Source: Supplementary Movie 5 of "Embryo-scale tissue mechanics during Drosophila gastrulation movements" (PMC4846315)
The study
The authors film whole Drosophila embryos during early gastrulation, when the mesoderm on the ventral side folds inwards, and ask how cells in the ventral, lateral and dorsal regions behave. They use light-sheet microscopy, mutants, laser manipulation and a computational model.

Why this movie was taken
It is part of the comparison of cytoskeleton and junctions between regions around the dorso-ventral axis. It is a single-panel view of lateral cells in what appears to be an unmanipulated embryo (no mutant or treatment is stated). Red: E-cadherin (adherens junctions, so cell outlines). Green: Myo-II (non-muscle myosin II; the paper's Myo-II marker is GFP-tagged myosin regulatory light chain). The printed clock runs from -5.02 to 15.62 min, about 14 s per frame; in the paper, 0 min is when ventral cells have lost on average 20% of their apical area, and this clock probably uses the same zero. The microscope (probably spinning disc), the scale bar length and the orientation of the view are not stated for this movie.

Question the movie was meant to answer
How are Myo-II and E-cadherin distributed in lateral cells over this period, and do their distribution or the cells' positions change, and when?

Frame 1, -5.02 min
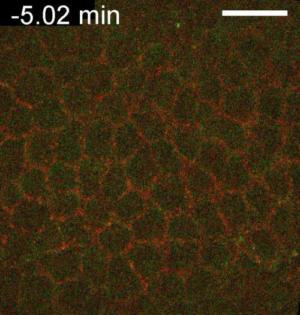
These are lateral cells of the early *Drosophila* embryo, a single-layered epithelium just formed by cellularization. E-cadherin clusters couple neighbours at adherens junctions and anchor the actin cortex, on which Myo-II pulls. Where Myo-II sits determines what that pulling does: in ventral mesoderm cells, a meshwork across the apical surface is known to constrict the apex and drive folding, whereas in the lateral ectoderm junctional Myo-II later becomes enriched on dorso-ventrally oriented contacts and drives cell intercalation. Lateral cells do not invaginate, yet they are mechanically linked to the mesoderm and can be pulled or stretched by it. The movie asks whether they reorganise their own myosin and junctions, or move, while the ventral tissue folds.

About five minutes before the probable onset reference, the cells form a closely packed sheet of rounded polygons of broadly similar size, with no consistent stretch. E-cadherin already outlines most of them, but as uneven patches and short segments, consistent with junctions still maturing. Myo-II is weak and diffuse within the outlines, with only a few isolated puncta and no apical meshwork or junctional cable. Low contractility is therefore likely, though signal this close to noise could hide a thin cortical pool. Outlines fade toward the edges, probably because the curved surface leaves focus.

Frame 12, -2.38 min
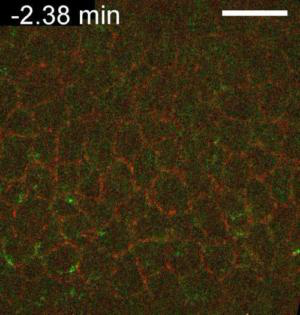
The lateral cells begin to assemble Myo-II into discrete clusters before the ventral onset reference. A few small foci appear by about -4 min, and brighter, more numerous ones follow from about -3.3 min, in a subset of cells across the lower half of the field. They sit inside cell outlines or beside junctions and do not stay in the same places from one time point to the next, which suggests transient foci rather than a stable network. Probably local Rho1–ROCK activation is phosphorylating myosin light chain and gathering filaments onto the apical actin cortex, as in the medial pulses known from other ectoderm studies.

The pulling seems too weak or brief to deform the tissue: cells show no consistent constriction or stretch, and Myo-II forms no continuous junctional cable. E-cadherin remains patchy along the contacts, with fainter outlines in the upper field. A small focal shift toward the apical surface could dim junctions while exposing Myo-II, so part of the rise may be optical.

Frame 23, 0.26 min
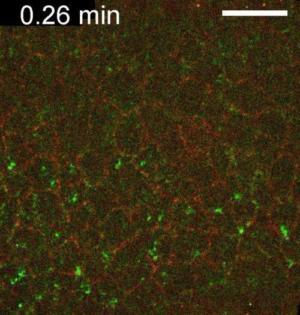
Myo-II activity spreads through the lateral epithelium as the ventral reference time is reached. Foci that were confined to a few cells are now brighter, more numerous and scattered over much of the lower two-thirds of the field, with weaker puncta beyond. Most change shape or place between time points, but one patch stays active for about a minute (-1.4 to -0.2 min), breaking into several puncta and brightening again. This refines the earlier picture of purely transient foci: some cells probably sustain or repeat myosin assembly, perhaps through renewed Rho1–ROCK activity.

The foci still do not join into an apical meshwork or junctional cables, so their pull is probably local and uncoordinated. Cells show no clear shared constriction or stretch, but from about -2 min the whole sheet creeps toward the quieter side of the field, by about a quarter of a cell length. Neighbouring tissue changing shape could push or pull it, and stage drift would look the same. E-cadherin contacts become dimmer and more broken after about -1 min; this could be junction remodelling or a shift to a plane above the junctions, which would also favour apical Myo-II.

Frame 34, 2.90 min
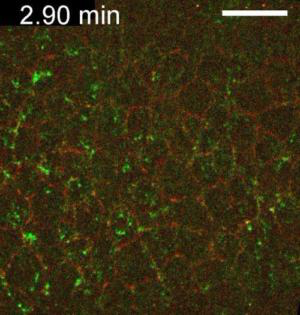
The lateral cells are now placing some Myo-II at their junctions while keeping active clusters across their apices. From about 1.7 min, short strings of Myo-II puncta overlap E-cadherin contacts, and by 2.90 min several such segments lie between cells, though gaps and uncoated contacts remain. In later ectoderm, medial myosin can flow to junctions and join a locally assembled junctional pool; either could be starting here, but neither is resolved. Without the embryo axes, this cannot be called planar polarity.

Apical activity has also spread into previously quiet cells, becoming strongest toward one side of the field. Two clusters in the lower part, one beside a junction, seem to persist from about 1.7 to 2.90 min while changing shape, so some sites are sustained or repeatedly renewed.

E-cadherin outlines are clearer again, so their earlier dimming was probably focal rather than junction loss. Cells show no obvious shared constriction or stretch, consistent with still uncoordinated tension.

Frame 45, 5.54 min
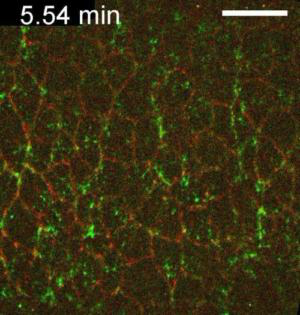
The lateral cells are shifting some Myo-II from scattered apical foci into longer junctional arrays, and these now share an orientation. From about 4.1 min, strings of puncta align along or close to E-cadherin contacts. By 5.54 min several run roughly parallel, some spanning more than one contact. The bias per contact is still weak: averaged over the field, contacts along the arrays carry only about a fifth to a third more Myo-II than crosswise ones. One array persists from about 4.6 to 5.54 min, outlasting most apical foci.

The sheet starts to move in the same minutes. It creeps along the direction of the arrays from about 3 min and speeds up after about 5 min, covering a third of a cell length by 5.54 min, while cells begin to elongate along that axis. That is what a pull from the folding mesoderm would do, though drift could add to the movement.

Emerging planar polarity is therefore only one reading, since stretched cells also turn their contacts and Myo-II into line. In later ectoderm, polarity on dorso-ventrally oriented contacts forms largely without mesoderm pull: it is similar in *twist* embryos, which lack invagination (PMC11081494). The axes remain unstated here.

Apical clusters continue to come and go, so the two pools coexist. E-cadherin outlines become more continuous, through junction maturation or better focus. I see no clear neighbour exchange.

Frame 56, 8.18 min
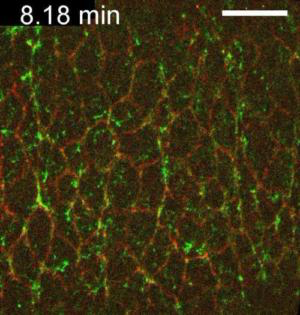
The lateral sheet is now clearly moving along the axis of its Myo-II arrays, and its cells stretch along that axis. Speed rises from about 0.3 to 0.6 cell lengths per minute by about 7 min, carrying the sheet some 1.3 cell lengths over this interval. Contacts across the field move together, and by about 7.5 min cells are roughly 1.3 times as long as wide, so this is tissue under load rather than drift alone. In other work, the invaginating mesoderm pulls ectoderm cells ventrally and stretches them dorso-ventrally, an effect almost lost in *twist* embryos (PMC11081494); the same pull is probably acting here.

As contacts turn into line, Myo-II extends into at least three gapped, roughly parallel multicellular arrays. Linking contractile contacts end to end probably lets neighbours share tension. Crosswise contacts are not yet clear of Myo-II: near the field's lower edge, a row of foci spans several cells crosswise at 7.22 min and is mostly dispersed half a minute later.

Apical clusters flare in many cells between about 6.5 and 7.2 min. One cell holds a medial patch at 7.22 min but is almost clear by 8.18 min, while Myo-II is strong at the vertex above it. Flow to junctions would explain this, as would medial disassembly with separate recruitment. This vertex lags its neighbours after about 7.7 min, so the motion is not rigid. No completed neighbour exchange is evident.

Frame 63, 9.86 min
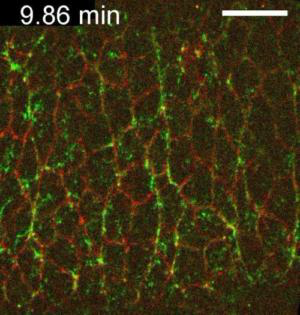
The lateral cells keep moving together along the axis of their Myo-II arrays, now at a steady pace of about half a cell length per minute, while Myo-II becomes more selective for contacts along that axis. The sheet advances nearly one cell length between 8.18 and 9.86 min, and E-cadherin contacts across the field share the motion. The Myo-II-rich vertex near the field's edge lags until about 8.7 min, then catches up, so its strip of cells briefly slips behind its neighbours. Stage drift alone would not cause such local lag; the folding mesoderm probably pulls the ectoderm through shared junctions, as other work describes, though some drift could be added.

Cells remain elongated along the arrays without clear further stretch. From about 8.7 min, contacts along the arrays carry on average nearly twice as much Myo-II as crosswise ones, against about 1.2 times earlier. Polarity per contact thus strengthens after the contacts have lined up and the sheet is moving.

Several nearly parallel Myo-II lines now span multiple cells, including one near the field's edge that was faint before. The array above the lagging vertex becomes nearly continuous and straight by 8.9 min, suggesting tension, then turns patchier, so these cables probably keep remodelling. Apical clusters persist alongside them. I see no clear neighbour exchange.

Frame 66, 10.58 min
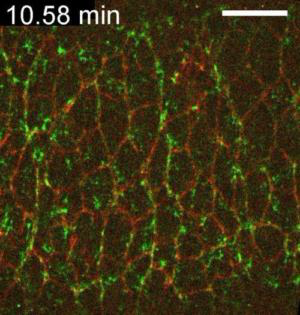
The lateral sheet keeps advancing along its Myo-II arrays at much the same pace as before. A Myo-II-marked vertex in the left half moves roughly half a cell length in 0.72 min, and E-cadherin vertices above and to its right shift similarly, consistent with coupled cells being carried along rather than one contact shrinking. Vertices near the lower edge move less; foreshortening on the curved embryo could explain this, as could real compression. Ventral pulling by the mesoderm remains the probable cause, without excluding drift.

The arrays survive transport but keep turning over. One left-hand contact becomes a thin, straight Myo-II line by 10.34 min, with a compact, ring-like cluster at its upper end, while an array on the right breaks into patches. Myo-II also occupies several crosswise or oblique contacts, so its orientation bias is incomplete. A medial cluster near the left array becomes denser between 10.10 and 10.58 min, showing that apical assembly continues alongside junctional myosin. No neighbour exchange is resolved.

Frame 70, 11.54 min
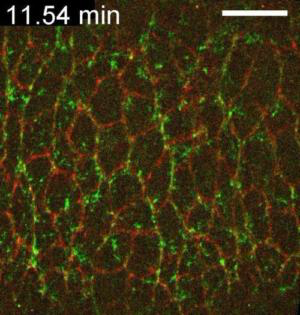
The lateral sheet is still carried along its Myo-II arrays, slowly at first and faster after about 10.8 min. An E-cadherin-rich crosswise contact in the left half advances about half a cell length by 11.54 min, and the main central array's vertices follow in the same direction. Mechanical coupling to the folding mesoderm still fits best, with drift not excluded.

That crosswise contact carried some Myo-II at 10.58 min but is mostly E-cadherin by 11.06 min, with Myo-II remaining near its ends, so the orientation bias sharpens there. Nearby, the ring-like cluster disperses while the line below it persists but becomes patchier.

Medial myosin is longer-lived in some cells: one cluster lasts about a minute, brightens, and seems to move further than its cell's outline, toward the lower end. Actomyosin flow or assembly of new foci could each explain this. Most cells keep their shape, and no neighbour exchange is clear, so junctional myosin is not yet visibly rearranging them.

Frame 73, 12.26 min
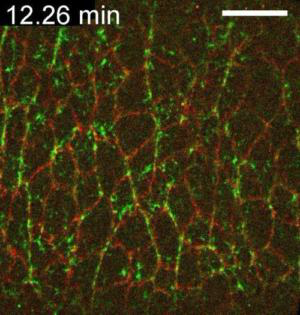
The lateral sheet keeps advancing along its Myo-II arrays, now at a fairly steady pace. Vertices on the left, centre and right all shift roughly half a cell length in 0.72 min, which fits coupled tissue still drawn by the mesoderm, or drift. Motion is not perfectly rigid: the E-cadherin-rich crosswise contact in the left half tilts as its left end advances further than its right. Drift alone would not tilt it, so local shear is probably present.

Several arrays become longer, thinner and straighter, notably the far-left line and one at upper centre, suggesting tension along them. Myo-II also gathers on an oblique contact above the tilting one, so polarity remains incomplete.

The long-lived medial cluster travels roughly with its cell, then fades by 12.26 min without visibly reaching a junction, favouring local disassembly. Another cluster forms in a neighbour by 12.02 min and spreads beside its lower oblique contact. No neighbour exchange is clear.

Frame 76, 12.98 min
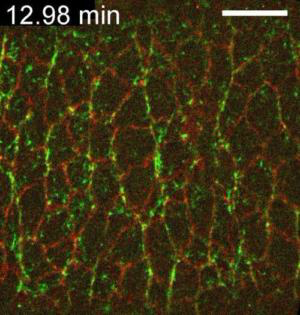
The lateral cells sharpen the alignment of their Myo-II while the sheet keeps moving along the arrays by about half a cell length, at a fairly steady pace. The Myo-II-rich oblique contact above the tilting one loses much of its signal by 12.50 min, and by 12.74 min a longer, nearly straight line runs through its lower end parallel to the other arrays. Junctional turnover could explain this, as could rotation or shortening of the oblique contact. Contacts there are clearly remodelling, but the outlines are too broken to show a neighbour exchange.

In the central array, puncta beside one contact give way to a dense Myo-II bar along it by 12.98 min. That fits apical myosin joining the junction, or local recruitment. The contact does not clearly shorten, so its pull is probably balanced by tension from neighbouring cells.

Medial assembly remains brief elsewhere: an arc-shaped cluster in the left half is prominent at 12.74 min and largely dispersed one time point later.

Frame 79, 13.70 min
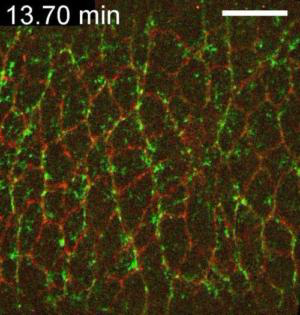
The lateral cells redistribute Myo-II within and beside their arrays while the sheet keeps travelling at a similar pace, with vertices on the left, centre and right advancing about half a cell length. The dense central bar stays strong until about 13.46 min, then breaks into separate clusters. As it does so, the side of the central cell that runs along the upper part of the bar shortens by roughly a quarter between 13.22 and 13.70 min. The bar was therefore probably pulling in this contact, and the load may have dispersed as the contact contracted; filament turnover alone could also break it up.

Elsewhere the cells consolidate. On the lower right, scattered puncta give way to a thin, longer Myo-II line over E-cadherin contacts. Near the bottom centre, a patch spread beside a contact at 13.46 min is compact at a nearby vertex by 13.70 min. Flow toward the junction would explain this, as would local disassembly and reassembly. In the left half, a cluster beside a contact enlarges by 13.46 min, then spreads into an arc along it.

Many crosswise contacts stay E-cadherin-rich with little Myo-II, though some oblique ones still carry it. No neighbour exchange is resolved.

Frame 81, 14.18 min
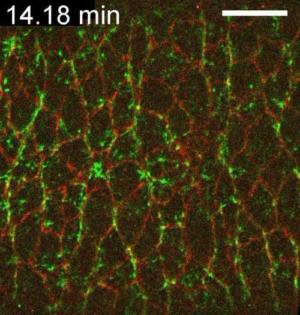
A lateral cell in the left half assembles the densest medial Myo-II cluster of this interval. Scattered puncta form a loose ring by 13.94 min and a compact patch by 14.18 min, while travelling with the cell. This fits local actomyosin contraction, probably through Rho1–ROCK, but continued recruitment could also explain it. The E-cadherin contacts around it do not clearly draw together, so any pull is probably resisted by neighbours or not yet transmitted to the junctions.

The arrays keep remodelling around it. Myo-II fills in a longer, denser line just below and to the left of this cell, and strengthens along the far-left array. The compact bottom-centre vertex cluster gives way to an elongated bar along its contact. Conversely, clusters left from the former central bar spread crosswise into the apex beside it, locally interrupting the array.

The sheet advances another third to half a cell length along the arrays, consistent with continued mesoderm pull or drift. No neighbour exchange is clear.

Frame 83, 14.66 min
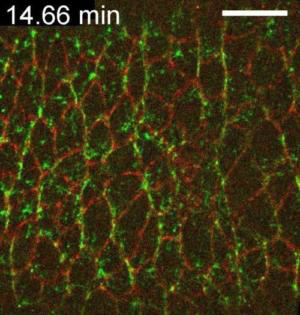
The lateral cells clear much of their medial Myo-II while junctional arrays persist. The dense left-half cluster becomes a compact wedge at the head of the array below it by 14.42 min, then a short, thin arc continuous with that line by 14.66 min. This favours medial actomyosin moving to or merging with the junction, although disassembly beside a persisting junctional pool would look similar. The E-cadherin outline of its cell is too broken to tell whether the apex constricted.

In the cell above, Myo-II forms a basket along the lower end, then remains mainly at the lower-left corner, beside an array. Clusters that had spread across the central apex dwindle, leaving a bright vertex with a line below it, so the local interruption largely closes. The far-left array breaks into patches yet keeps its course.

Upper vertices advance about half a cell length, lower ones less. As before, foreshortening or compression along the arrays could explain this. No neighbour exchange is resolved.

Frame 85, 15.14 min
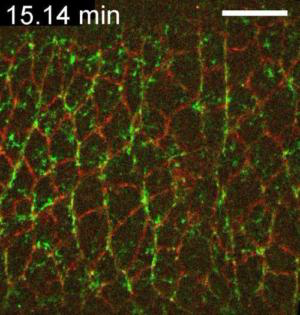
The lateral cells join neighbouring stretches of junctional Myo-II while medial clusters come and go. In the central array, Myo-II gathers at the vertex below the former bar by 14.90 min. A denser line fills in beneath it as puncta in the apex beside it decline, largely closing a gap; flow toward the junction or separate recruitment could each explain this. The basket cell loses its corner cluster, but the adjoining array persists, so array myosin again outlasts medial myosin.

Polarity remains incomplete: a medial cluster in the left half at 14.90 min is followed by a Myo-II bar along an oblique contact by 15.14 min.

The sheet advances roughly a quarter to a third of a cell length, and the left half also shifts slightly away from the central array, so motion is not purely rigid; spreading or surface curvature could explain this. Nearby, E-cadherin contacts form an X-like junction, possibly a four-way vertex preceding exchange, but broken outlines leave this unproven.

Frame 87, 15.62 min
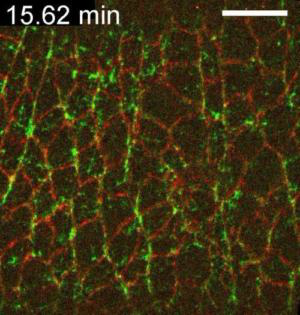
The lateral cells end the movie still turning over Myo-II within persistent arrays. In the upper central array, patchy clusters become a nearly continuous line by 15.62 min, while the long, straight line to its right dims and breaks up although its E-cadherin contacts remain. Myo-II also drops along the oblique left-half contact, leaving it E-cadherin-rich and sharpening polarity there. Selective junctional recruitment and loss could explain these changes. A cluster beside one right-half array spreads across the adjoining apex, then condenses toward the next array, so medial myosin remains dynamic.

The sheet advances another quarter to two-fifths of a cell length, upper vertices most, and the left half keeps shifting slightly sideways, so the motion remains uneven. Cells are rounder again than at 8–9 min, so part of their stretch has been lost. The X-like junction leads to no clear new crosswise contact, so exchange remains unproven. Overall, Myo-II foci come first; alignment of junctional Myo-II, cell stretch and movement then begin together within about two minutes, and strong enrichment on aligned contacts follows. That order gives no support to the arrays driving the movement.

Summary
Lateral cells form an epithelium coupled by E-cadherin junctions, through which the pull of Myo-II or of neighbouring tissue can spread. At -5.02 min Myo-II was weak and diffuse, so contractility was probably low. Small apical foci appeared from about -4 min, brightened after -3.3 min and spread through much of the sheet by 0.26 min. From about 1.7 min some Myo-II overlapped junctions. Strings began to align at about 4.1 min and were roughly parallel by 5.54 min. By 8.18 min they formed gapped multicellular arrays. Enrichment on contacts along the arrays over crosswise ones was slight until then, nearly twofold from about 8.7 min and about twofold from 11 min. Medial clusters continued to form and disperse alongside, and the arrays kept turning over internally.

The sheet first crept about a third of a cell length one way (about -2 to 1 min), then reversed. From about 3–5 min it moved along the arrays, reached about 0.6 cell lengths per minute by 7 min and held near that pace to the end, some six cell lengths in total. Cells went from nearly round to about 1.3–1.4 times as long as wide along this axis by 9 min, then partly rounded up. The mesoderm probably pulled the sheet through shared junctions, as in other work (PMC11081494). No completed neighbour exchange was resolved.

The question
The movie largely answers this. Myo-II goes from near absence (-5.02 min) to scattered apical foci (about -3 to 0.26 min), then to coexisting medial and aligned junctional pools (5.54 min onward; most polarised at 11–15.62 min). E-cadherin outlines most contacts throughout and becomes more continuous, but focus changes prevent firm conclusions about its amount. Cell positions change strongly from about 5 min. Most cells in view at the end were outside the field at the start, so early and late Myo-II are seen largely in different cells. Local lag, shear and stretch show that the motion is not drift alone. In the study's whole-embryo view (Supplementary Movie 1), both flanks likewise back away slightly, then move toward the ventral midline, though a few minutes later on its clock. Ventral direction and dorso-ventral alignment of the arrays remain inferences, because this view's axes are unstated, and one movie gives no regional comparison.

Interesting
1. Movement, stretch and alignment start together (about 3–5.5 min), but strong Myo-II enrichment per contact comes only from about 8.7 min. Pull may first line up the contacts, and patterning then load them with Myo-II. Timing is fairly certain, cause a guess. In *twist* embryos, Myo-II polarity is almost normal without mesoderm pull (PMC11081494), which favours patterning. Track each contact's angle, strain and Myo-II in normal embryos, in *twist* embryos and in embryos lacking anterior–posterior patterning.

2. The dense central bar (12.98 min) broke up after 13.46 min while the contact along its upper part shortened to about half (13.22 to 14.42 min), and a line reformed there by 15.14 min. This may be one contractile pulse, with tension recruiting Myo-II back to the same boundary. The shortening is fairly certain for this one contact, the feedback a guess. Relate Myo-II to contact length over many contacts, then sever an array by laser and follow recoil and Myo-II recovery.

3. A dense medial cluster (14.18 min) became a wedge, then an arc continuous with an array (14.42–14.66 min). Medial actomyosin may feed junctions, but another cluster faded without visibly reaching one, so confidence is low. Image faster with an F-actin marker and continuous membrane label, or photoconvert medial Myo-II and track it.

